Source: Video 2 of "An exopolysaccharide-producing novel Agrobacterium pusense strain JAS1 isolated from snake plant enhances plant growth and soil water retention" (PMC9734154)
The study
The authors isolated a rod-shaped, gram-negative Agrobacterium pusense strain, JAS1, from leaf tissue cultures of Sansevieria trifasciata. They characterise its growth on different media, its secreted polysaccharide, and its effects on plants and soil.

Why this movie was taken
It is part of the description of how JAS1 grows and behaves on nutrient agar, where it forms swarms. The swarm front was disturbed with a fine aseptic needle, and bacteria that came off it were filmed by light microscopy (the methods mention a phase-contrast microscope). Single panel, no fluorescent marker, no printed labels, clock or scale bar. The supplement calls it a 4-second clip; the frame interval, magnification and scale are not given. The paper describes bundled 'spindles' in the swarms, but does not say what the long, thin, dark filaments in these frames are. The caption and file order point to Video 2; another video in the set shows root hairs with JAS1, so a mix-up cannot be fully excluded.

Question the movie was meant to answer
How do individual JAS1 bacteria behave once separated from the swarm?

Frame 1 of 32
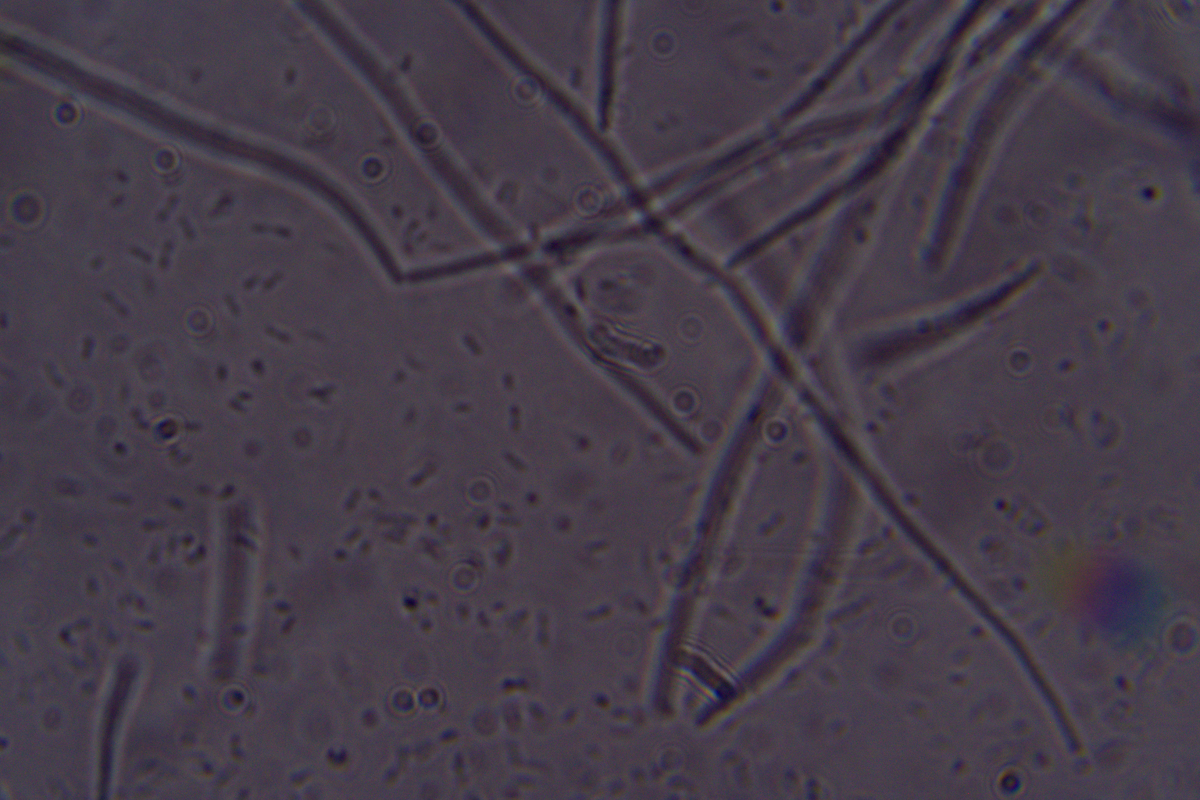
Agrobacterium pusense JAS1 cells, disturbed from their swarm front, now lie dispersed in liquid as short rods, dark by phase contrast. Many are single, and many others are about twice as long with a waist, probably dividing cells or pairs still stuck end to end. In a swarm, cells are crowded and move collectively; here the rods point in many directions, so that ordered packing is absent. Related agrobacteria swim in straight runs with tumbles, driven by four to six flagella [PMC4018554], too thin to see here. Separation therefore tests whether each rod can propel itself or merely jiggles and drifts. One frame cannot decide this, but a few faint, thin streaks among the crisp rods could be cells moving during the exposure. Soft pale discs are probably cells at other depths; the sharp rings could equally be dirt on the optics.

The long filaments are many times a rod's length, and some cross, bend sharply or taper. No individual rods can be resolved within them, so they are not clearly bundled "spindles". Elongated cells, polysaccharide strands or fungal hyphae remain possible. A mix-up of clips is unlikely, because the companion clip labelled as root hairs shows broad, thick-walled tubes quite unlike these.

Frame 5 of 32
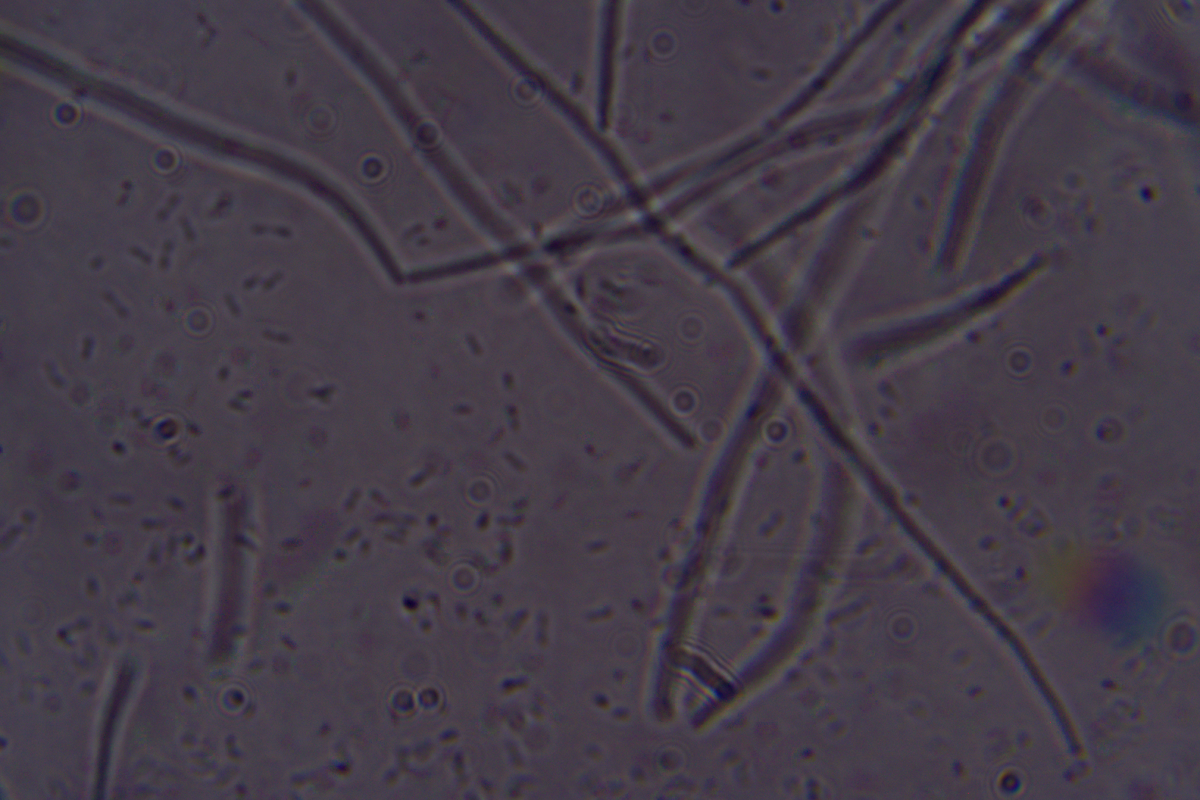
JAS1 cells now divide into two behaviours: crisp rods that hold their place, and faint, thin ones that dart through the open fluid. Many well-focused rods keep both position and angle for about half a second, if the 32 frames span the stated 4 seconds. Free rods this small should jitter and turn, so these are probably stuck to the glass or held in secreted polysaccharide. Between them, one blurred rod curves past a resting rod and heads toward the upper end of the isolated upright piece, covering about three to four lengths of a long rod in two frame steps. It points along its path and its neighbours do not move, as expected of a swimmer blurred by its own speed. Its path bends, as swimming E. coli do close to a surface [PMC4438609]. Other small bodies fade or appear, probably by moving through focus.

The filaments neither grow nor swim. One free end, above the tapered piece, swings by about half a long rod's length, while the crossing points and sharp bend stay put. Some other loose ends shift slightly the opposite way, which argues against stage drift. These are probably flexible, partly anchored strands bent by weak flow.

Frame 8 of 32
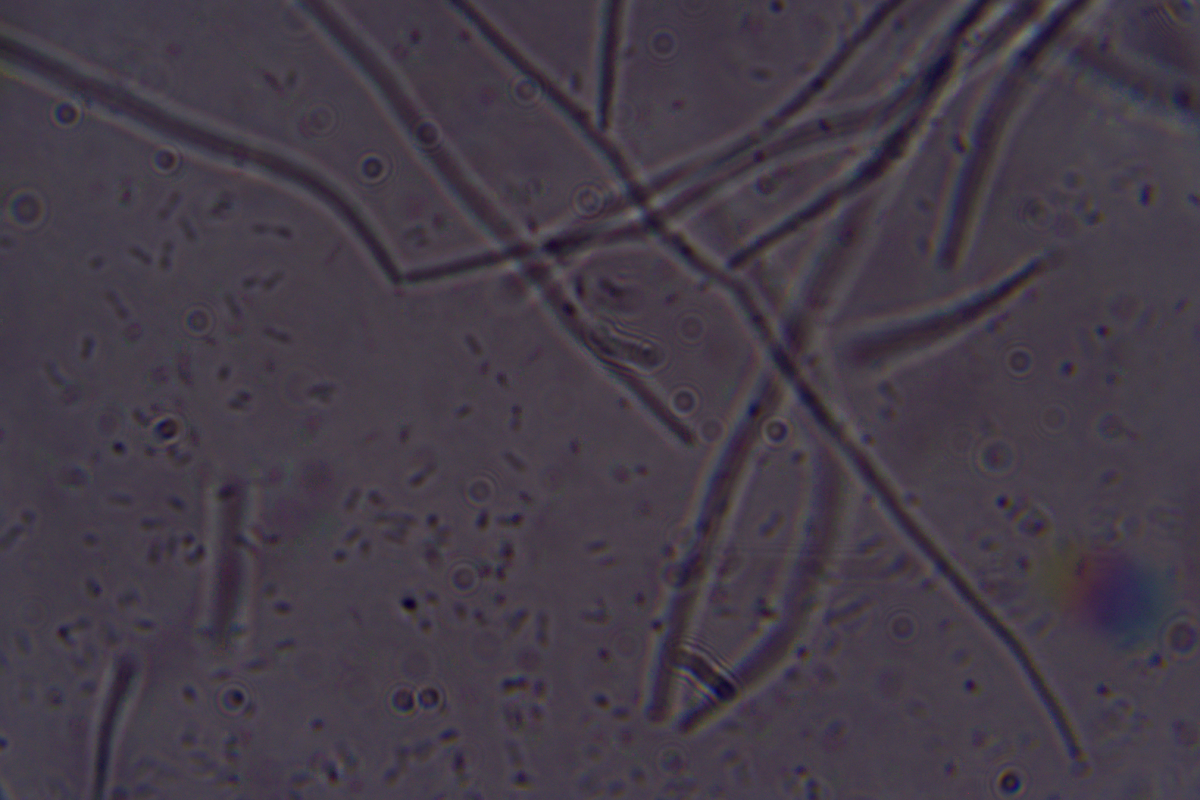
JAS1 swimmers now reach settled cells and appear to disturb them. A thin rod already heading for a settled pair in the open fluid arrives there; the pair briefly loses contrast and then lies tilted the other way, while rods around it keep place and angle. A bump from the swimmer would explain this, though the pair could also have pivoted by chance on a loose attachment. The rod above the pair then tilts and shifts a little as a small, blurred body passes beside it. These cells are therefore held loosely, perhaps at one end, rather than cemented flat.

Other changes are movements in depth. On the far side of the filaments, a round dark cell becomes a tilted rod without leaving its place, as if an end-on cell tipped over, and another dark cell fades almost on the spot, as expected when it leaves the focal plane.

The filaments again bend passively: the lower, blurred strand bows sideways and its free end shifts by about one rod length, while the crossings hold. Weak flow above the glass probably bends it, but it moves strands far more slowly than the thin rods travel.

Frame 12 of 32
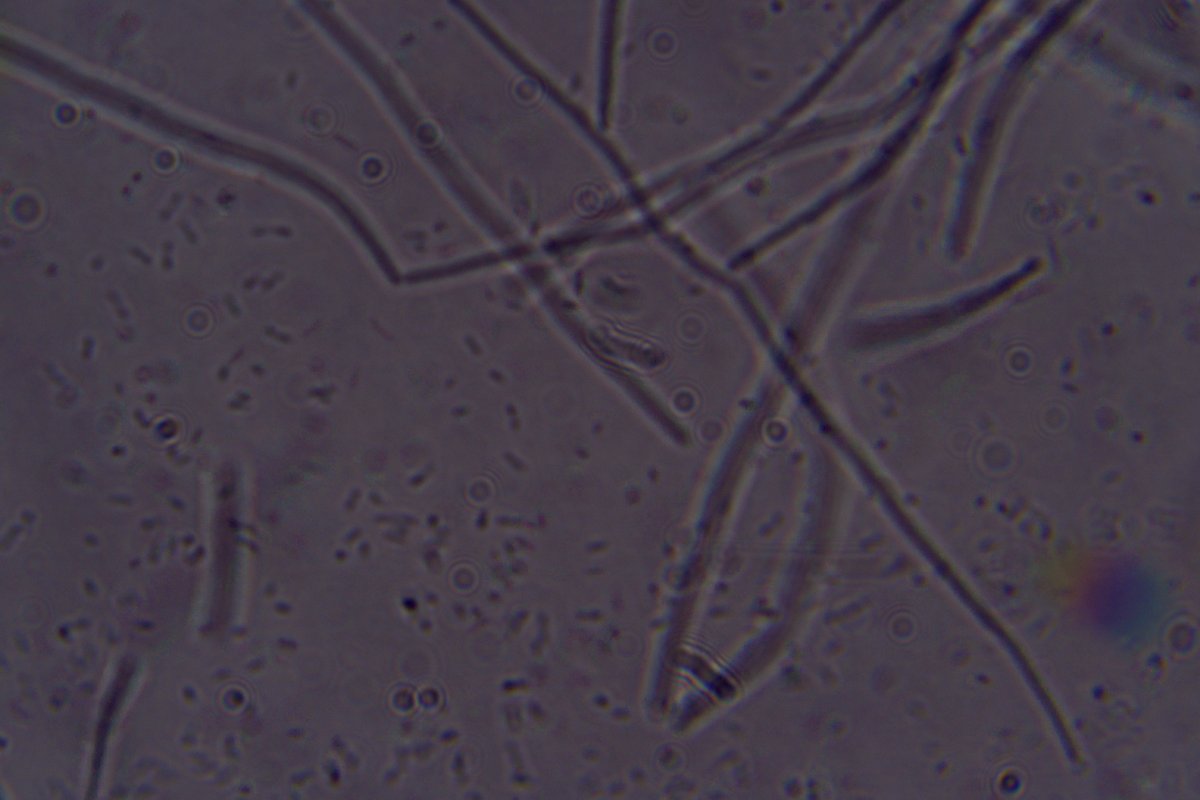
One JAS1 cell now makes a run that can be followed through the whole interval, the clearest swimming so far. It starts beside the strand with the sharp bend and crosses the open fluid away from it, always pointing along its path, passes a resting rod and reaches the next settled cell, about seven lengths of a long rod in half a second. Its steps alternate short and long, so the frames are probably unevenly spaced. In the latest frame, other thin rods lie at different angles in the same patch of fluid. A current would carry them together and drag the crisp rods beside them, which stay put; flagellar propulsion is therefore the best explanation. The settled rods are probably held to glass or in polysaccharide.

Among the filaments, small dark bodies appear below the tapered piece midway through the interval and stay nearby, more likely cells settling or entering focus.

The tapered piece tilts in depth: its narrow tip sharpens while settled rods stay equally sharp, so refocusing is unlikely. The free filament end above it continues to swing and the crossings hold. Loosely anchored strands in weak flow would behave this way, an order of magnitude more slowly than the swimmer.

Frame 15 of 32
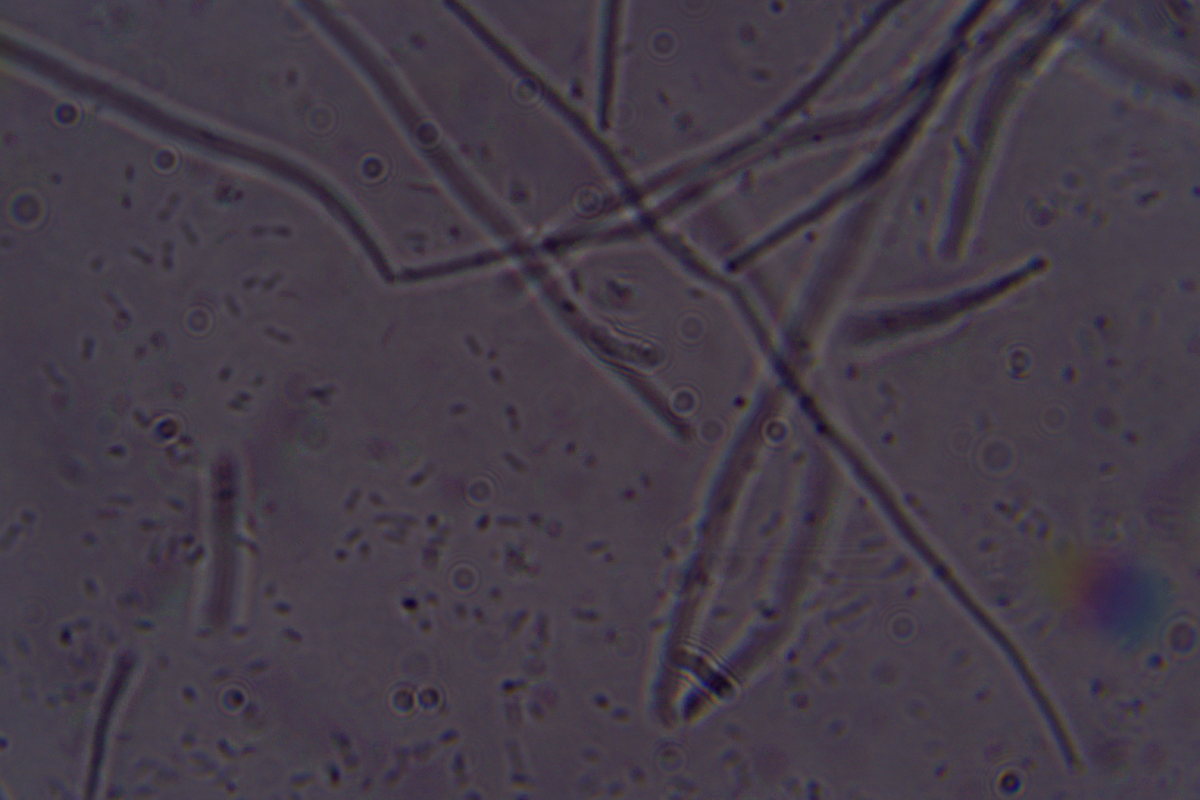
JAS1 swimmers cross the field in several directions at once while the settled rods stay in place. In the space between the bent strand and its neighbour, a slim dark rod moves about four lengths of a long rod in three frame steps, pointing along its path toward the neighbouring strand. In the open fluid below, another thin rod heads toward the bent strand early in the interval, opposite to the run seen just before. Opposite courses in nearby fluid cannot come from one current, so these cells are almost certainly propelling themselves.

Slower changes are a different matter. A body beside the lower strand goes from a smudge to a compact dark dot almost on the spot, as expected if a rod tips end-on or settles into focus.

The filaments now creep as a loose network past fixed rods: the sharp bend and the main crossing, still until now, both shift the same way by about a quarter to a third of a long rod's length. The tapered piece's thick end gains a clearer edge. Slow flow probably moves and tilts these weakly held strands; nothing indicates growth.

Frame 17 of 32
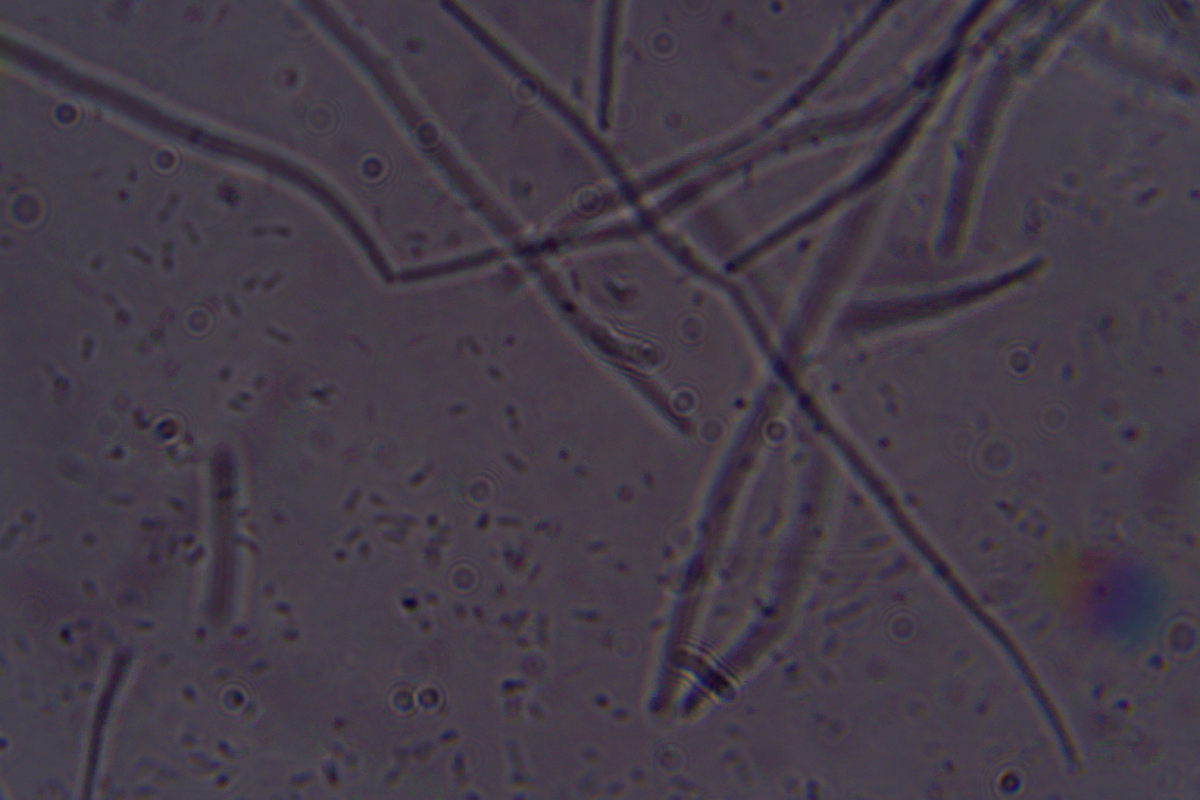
Two JAS1 cells now swim through the same stretch of open fluid on different courses. One leaves the neighbourhood of a resting pair and slants across the fluid; the other heads away from the sharp bend toward the crowded patch. Each advances along its own long axis by about four lengths of a long rod in only two frame steps, while crisp rods between them keep place and angle. Diverging paths beside unmoved cells rule out a shared current and fit flagellar propulsion.

Below the tapered piece, a dark body lies within a sharp ring and loses some contrast. The ring itself has not moved or changed since the start and is probably an optical mark, so only the body is likely to be a cell, drifting slightly out of focus. A rod-like spur on a hanging strand stays with it, perhaps a bacterium attached there.

The tapered piece keeps tilting, its thick end sharpening as its tip loses contrast, while the sharp bend barely moves further. Loosely held strands in weak flow would behave this way; they do not lengthen.

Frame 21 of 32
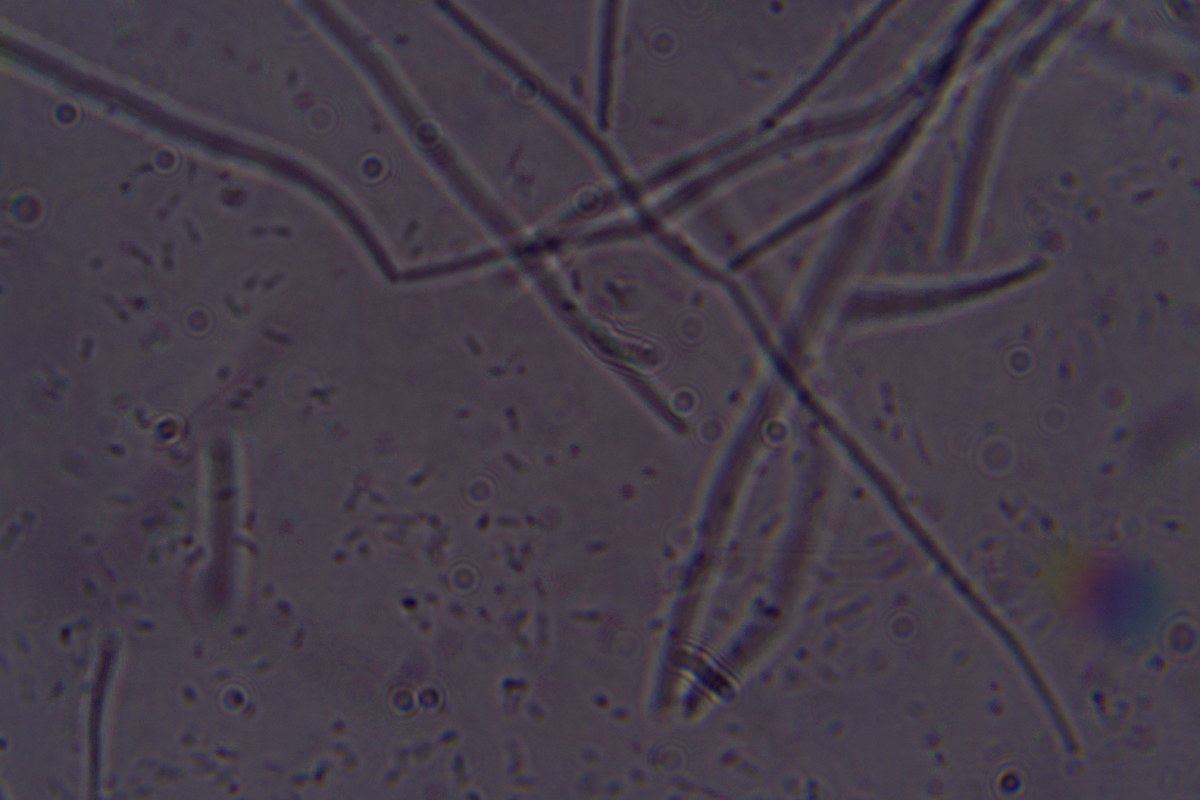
JAS1 swimming continues at several places. The cell heading for the crowded patch goes on past the midpoint of the open fluid and nears the settled cells there, so its whole run is about seven lengths of a long rod in roughly half a second. Below the tapered piece, another thin rod appears late in the interval and advances along its own axis, beside the long strand, by nearly two lengths in one step.

Near the crossing strands, a thin rod just below the lower strand moves to the upper one, a little each frame, until it can no longer be told apart from a dark spot already there. It covers only one to two rod lengths in the interval, far slower than the swimmers in open fluid. It may be slowed by contact with the strands, or drifting. A dark body beside the main crossing fades almost in place, probably leaving focus.

Most crisp open-fluid rods stay fixed. The short lower strand's free end swings steadily sideways and the long strand's tip draws back by about half a rod length, as expected of weakly held filaments bending in flow.

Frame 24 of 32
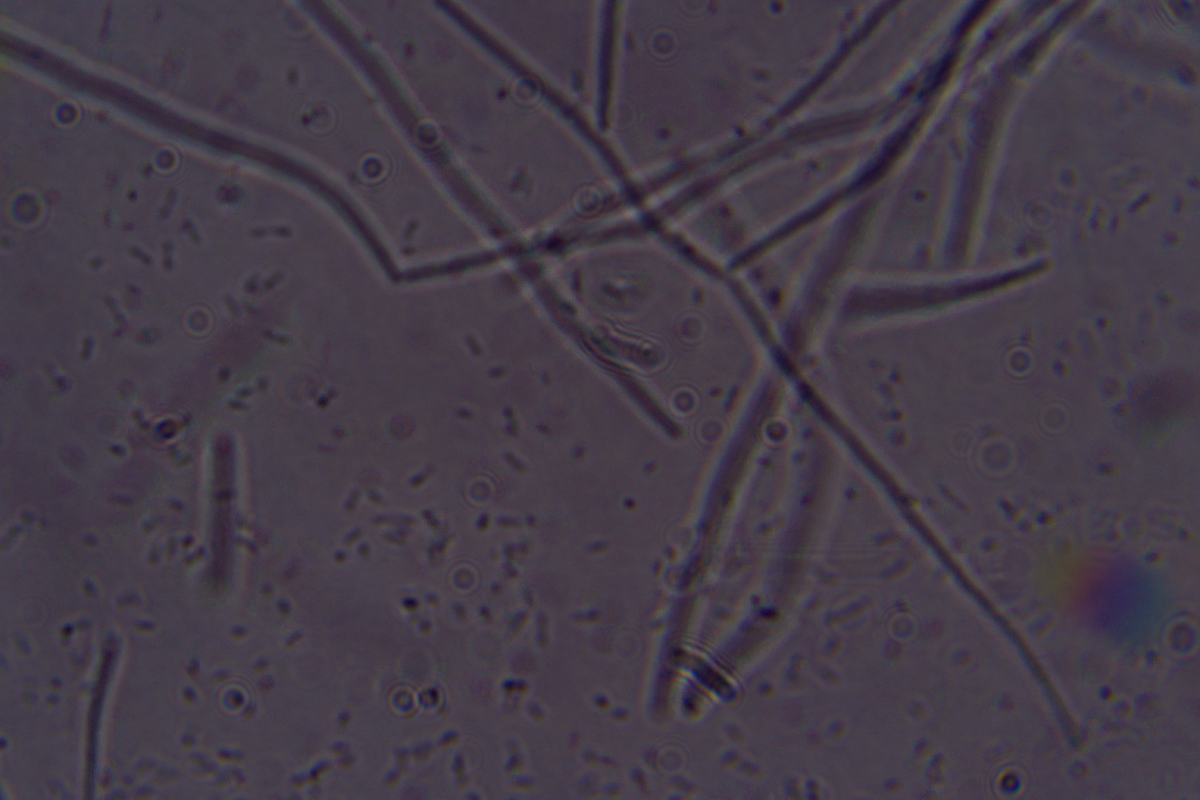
Below the tapered piece, the JAS1 rod that had just begun moving beside the long strand makes another step of about two lengths along its axis, then almost stops and creeps on in nearly the same direction. It is followed through every frame of the interval, so this is a genuine run that slows, not a single unexplained jump. A swimmer that nears the strand or the glass, or pauses before a turn, would do this. The cells around it do not share the movement, which argues against drift.

Mobility is not confined to the filaments, since faint streaks also keep crossing the open fluid between crisp rods that hold position and angle. Near the filaments, the dark spot where the earlier rod merged with the upper strand lifts to the strand's edge, and a similar body then lies a little farther along. If it is the same cell, it was only touching the strand. Two dark bodies become clear between nearby strands and one is then lost, probably by crossing the focal plane.

The isolated upright piece looks shorter and sharper as its lower end draws upward, probably tilting in depth, while the sharp bend moves back toward its starting place. Neither suggests growth.

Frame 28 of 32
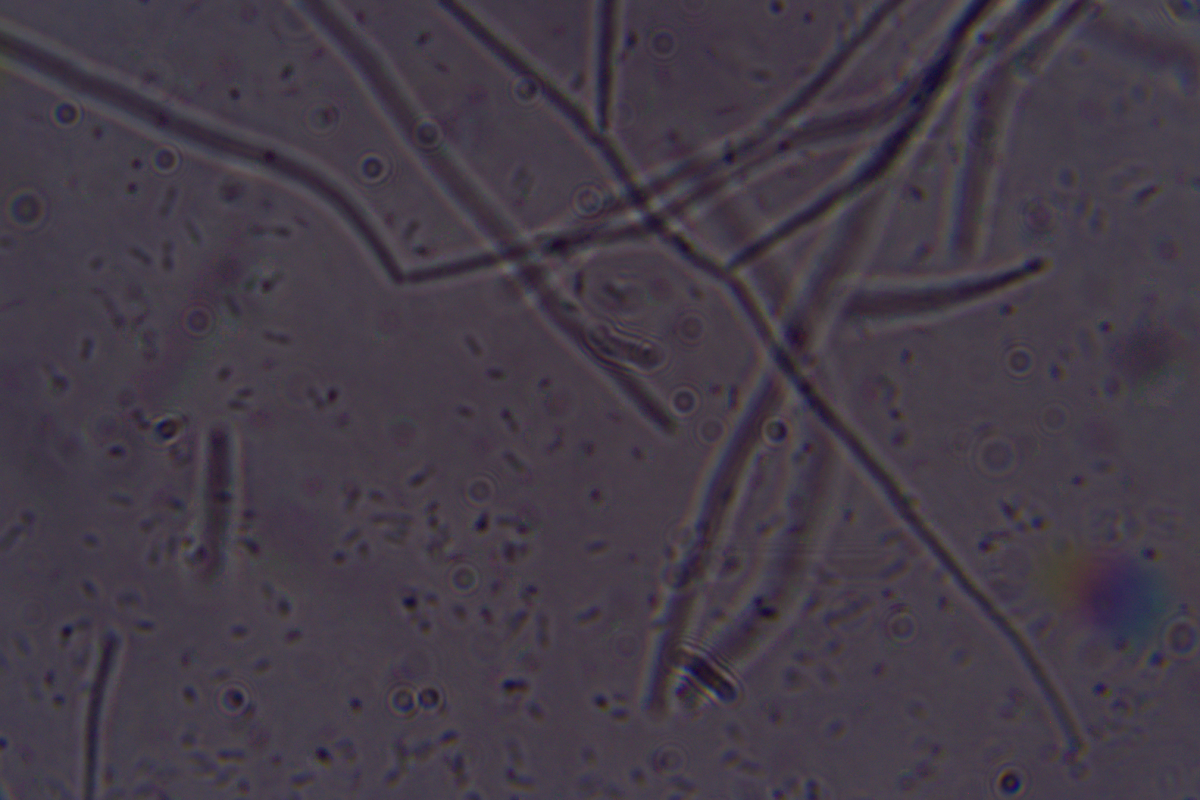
JAS1 cells now show both swimming and slow changes of depth. In the open fluid, a blurred, thin rod moves away from a small settled group by about two lengths of a long rod in one frame step, pointing along its path, while the group stays put. This fits a swimmer leaving the surface-held cells, although its release from them is not seen.

Just above the tip of the tapered piece, a compact dark cell spreads into a pale disc over a few frames, as expected when it leaves the focal plane, while rods nearby keep their place and contrast. A small body becomes clear beneath the same piece late on and shifts only slightly. Settling, drift or slow swimming could produce these.

A dark bead appears at the tapered tip in the latest frame. The long strand's end carries a similar bead midway through the interval, but by the latest frame it has weakened and a faint body lies just beyond the tip. These may be cells touching the ends, or the tips tilting in depth; stable attachment is not shown.

The isolated upright piece keeps creeping upward and the middle strand's free end retracts a little, so the same slow, uneven flow probably persists.

